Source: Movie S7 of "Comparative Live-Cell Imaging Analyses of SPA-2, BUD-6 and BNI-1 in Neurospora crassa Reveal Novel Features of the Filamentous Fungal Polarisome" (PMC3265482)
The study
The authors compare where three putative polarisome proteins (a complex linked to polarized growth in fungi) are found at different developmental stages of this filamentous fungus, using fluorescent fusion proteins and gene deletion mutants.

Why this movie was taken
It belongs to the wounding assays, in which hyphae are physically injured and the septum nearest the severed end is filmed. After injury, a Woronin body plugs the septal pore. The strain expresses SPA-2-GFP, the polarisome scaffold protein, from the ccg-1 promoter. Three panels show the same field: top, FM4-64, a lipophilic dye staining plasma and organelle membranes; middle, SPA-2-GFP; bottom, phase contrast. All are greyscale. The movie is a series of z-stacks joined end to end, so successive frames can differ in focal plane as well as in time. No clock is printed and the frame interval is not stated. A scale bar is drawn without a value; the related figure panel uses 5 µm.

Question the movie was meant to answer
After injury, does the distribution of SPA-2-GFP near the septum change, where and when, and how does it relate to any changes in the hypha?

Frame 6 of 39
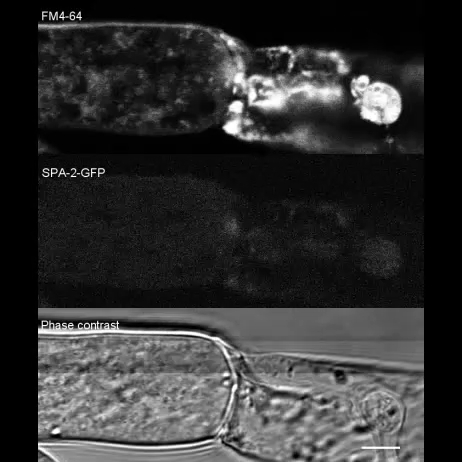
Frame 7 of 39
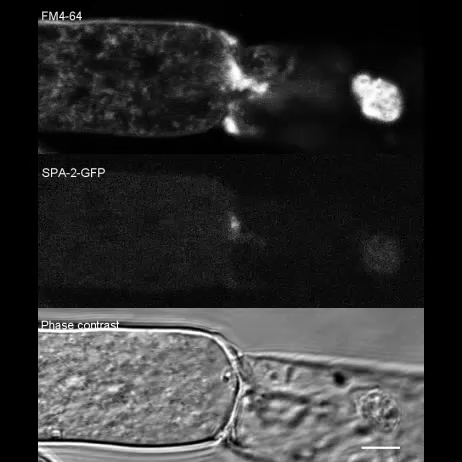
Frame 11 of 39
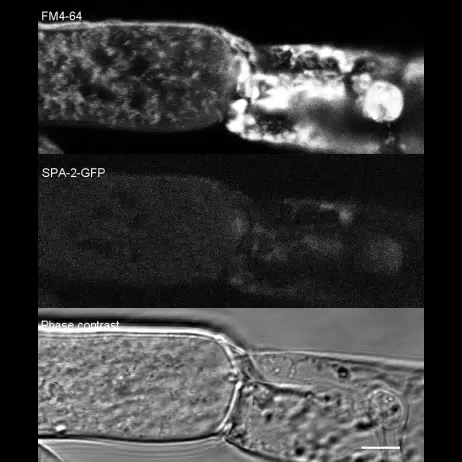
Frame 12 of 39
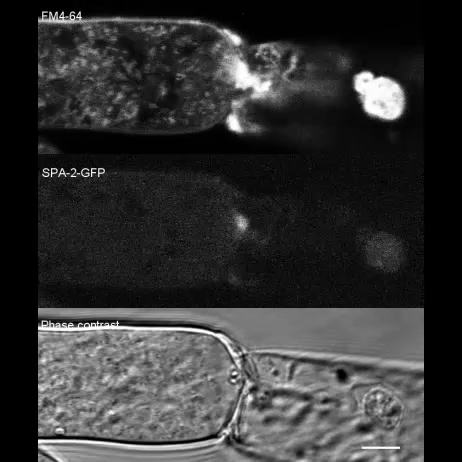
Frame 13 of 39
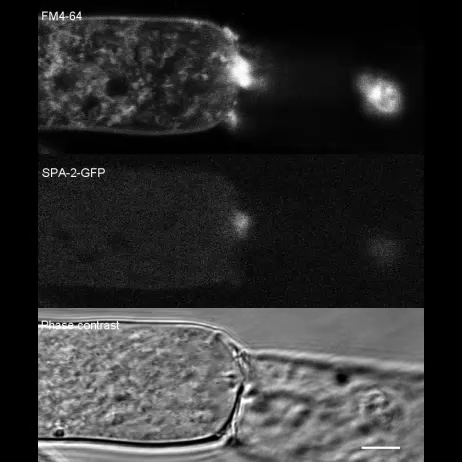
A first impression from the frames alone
SPA-2 marks one small septal site before any lobe is visible, and that site becomes the new apex. Seen: a compact SPA-2-GFP patch sits at mid-septum in frames 6-10 and 12-14 with no lobe. In frames 17-20 it lies farther into the dead compartment, on the front of the first bulge. The dead remnant and lower septal edge are at least as FM4-64-bright yet give weaker GFP-channel signal, so bleed-through is a poor explanation. Inference: a cross-wall that is normally not a growth site is turned into a polarity site before visible outgrowth. The time of recruitment is unknown because frames 1-5 may have missed the depth of the patch.

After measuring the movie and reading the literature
Growth protein marks plugged cross-wall before regrowth
In one cut fungal filament, the growth-organising protein SPA-2 formed a small spot at the plugged cross-wall before any bulge could be seen, and was then on the front of the new tip, as the paper itself reports.

This rests on one hypha: 1 of 1 SPA-2 wounding events. No untagged strain, dye-free repeat or pre-injury frame exists, so onset and cause cannot be tested.

When a Neurospora hypha is cut, the nearest septum is plugged and the surviving compartment soon grows a new hypha through it. The first reader noted that SPA-2-GFP forms one compact spot at mid-septum before any lobe is visible, then sits on the front of the first bulge. The pixels bear this out. In frames 7-10 the spot is 133-182 grey levels above background, against about 11-18 for cytoplasm, and phase contrast shows no lobe. In frames 17-20 a small arc-shaped bulge carries the spot on its front.

Two artefacts could mimic this. The movie joins z-stacks, so I compared frames whose dead-compartment texture matched. After 4-5 px of drift is removed, the spot still advances 10-11 px, about 1.6 µm, from frame 12 to 17. FM4-64 could also leak into the GFP channel. Yet pixels elsewhere that are equally dye-bright never exceed GFP 55 in frames 7-10, 12-13 and 17-20, while the spot is 127-182. In frame 21 the whole lobe is dye-bright but GFP is high only at its front.

Some measurements weaken the case. The dye is clipped at the spot, debris reaches GFP 99 in frame 16, frames 14-15 are weak and lack good comparison pixels, and the same dye check in the BNI-1 movie is only partial. A bulge below about 0.6 µm by frame 12 is not excluded.

GFP at the old site falls to near cytoplasm by frames 21-22, consistent with relocation but not proof that the same molecules move. Among three wounding movies of other proteins, two show plug signal before a lobe; only BNI-1 moves on as SPA-2 does, and BUD-6 keeps a cluster at the plug.

That the septum becomes a polarity site before visible outgrowth is thus supported as localization; causation is untested. It is also the paper's own conclusion. Figure 4D shows this hypha, Figure 4E shows SPA-2 caps on other regrowing tips, the text describes recruitment then relocation, Table 3 says "recruitment to septal plug prior to repolarization", and Figure 15E draws it. The closest other paper opened reports the same order for fimbrin patches. The observation is real and well read, but nothing is left as new.

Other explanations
1. FM4-64 bleed-through or autofluorescence as main source. For: both dyes excited at 488 nm, clipped FM at the spot, debris GFP up to 99. Against: equally FM-bright pixels elsewhere stay at or below 55 in frames 7-10, 12-13 and 17-20; front-only GFP in the lobe. In S11 most FM-bright pixels away from the BNI-1 line give little GFP (median 13-19), but some reach 57-79 against a line of 80-100, so that control is only partial. Likelihood 0.05.
2. Focus or drift explains the forward shift. Against: near-matched texture and net 10-11 px. Likelihood 0.02.
3. Plug SPA-2 serves sealing, and a separate pool makes the tip. For: authors propose a role in plug completion, and BUD-6 has two pools. Against: GFP at the former position falls to near cytoplasm by frames 21-22, but exchange through the cytoplasm would look the same. Likelihood 0.2; it overlaps with the main explanation.
4. A tiny bulge already existed when the spot was first seen. Not excluded. Likelihood 0.2.

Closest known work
PMC3265482 (source, opened): the identical finding in the same hypha; nothing is left as new.
PMC12387980 (passages opened): fimbrin-marked endocytic patches gather as a crescent at the plugged septum of cut N. crassa hyphae, then a tip emerges with an apical cap. Same order, different protein, broader crescent, later collar at about 60 min.
PMC5133687 (passages opened): review citing the source for polarisome proteins at tips; passages returned do not mention the wound case.
PMC3210136 (opened, searched): no match for injury, plug or SPA-2.
PMC10023807 (abstract only): septal pore plugging proteins in Aspergillus oryzae.

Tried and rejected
- GFP-versus-FM regression in the dead compartment: clipping prevents true unmixing, so equally bright pixels were compared instead.
- Automated peak search in late frames jumped to debris or hit the window edge; not used.
- Dating recruitment from frames 1-5: not possible.
- Row-198 profile at frame 31 missed the lobe tip; not used.
- S11 as a dye control: only partial, since some FM-bright pixels reach GFP 57-79; its panel alignment is weak (best correlation 0.37), so it carries little weight.

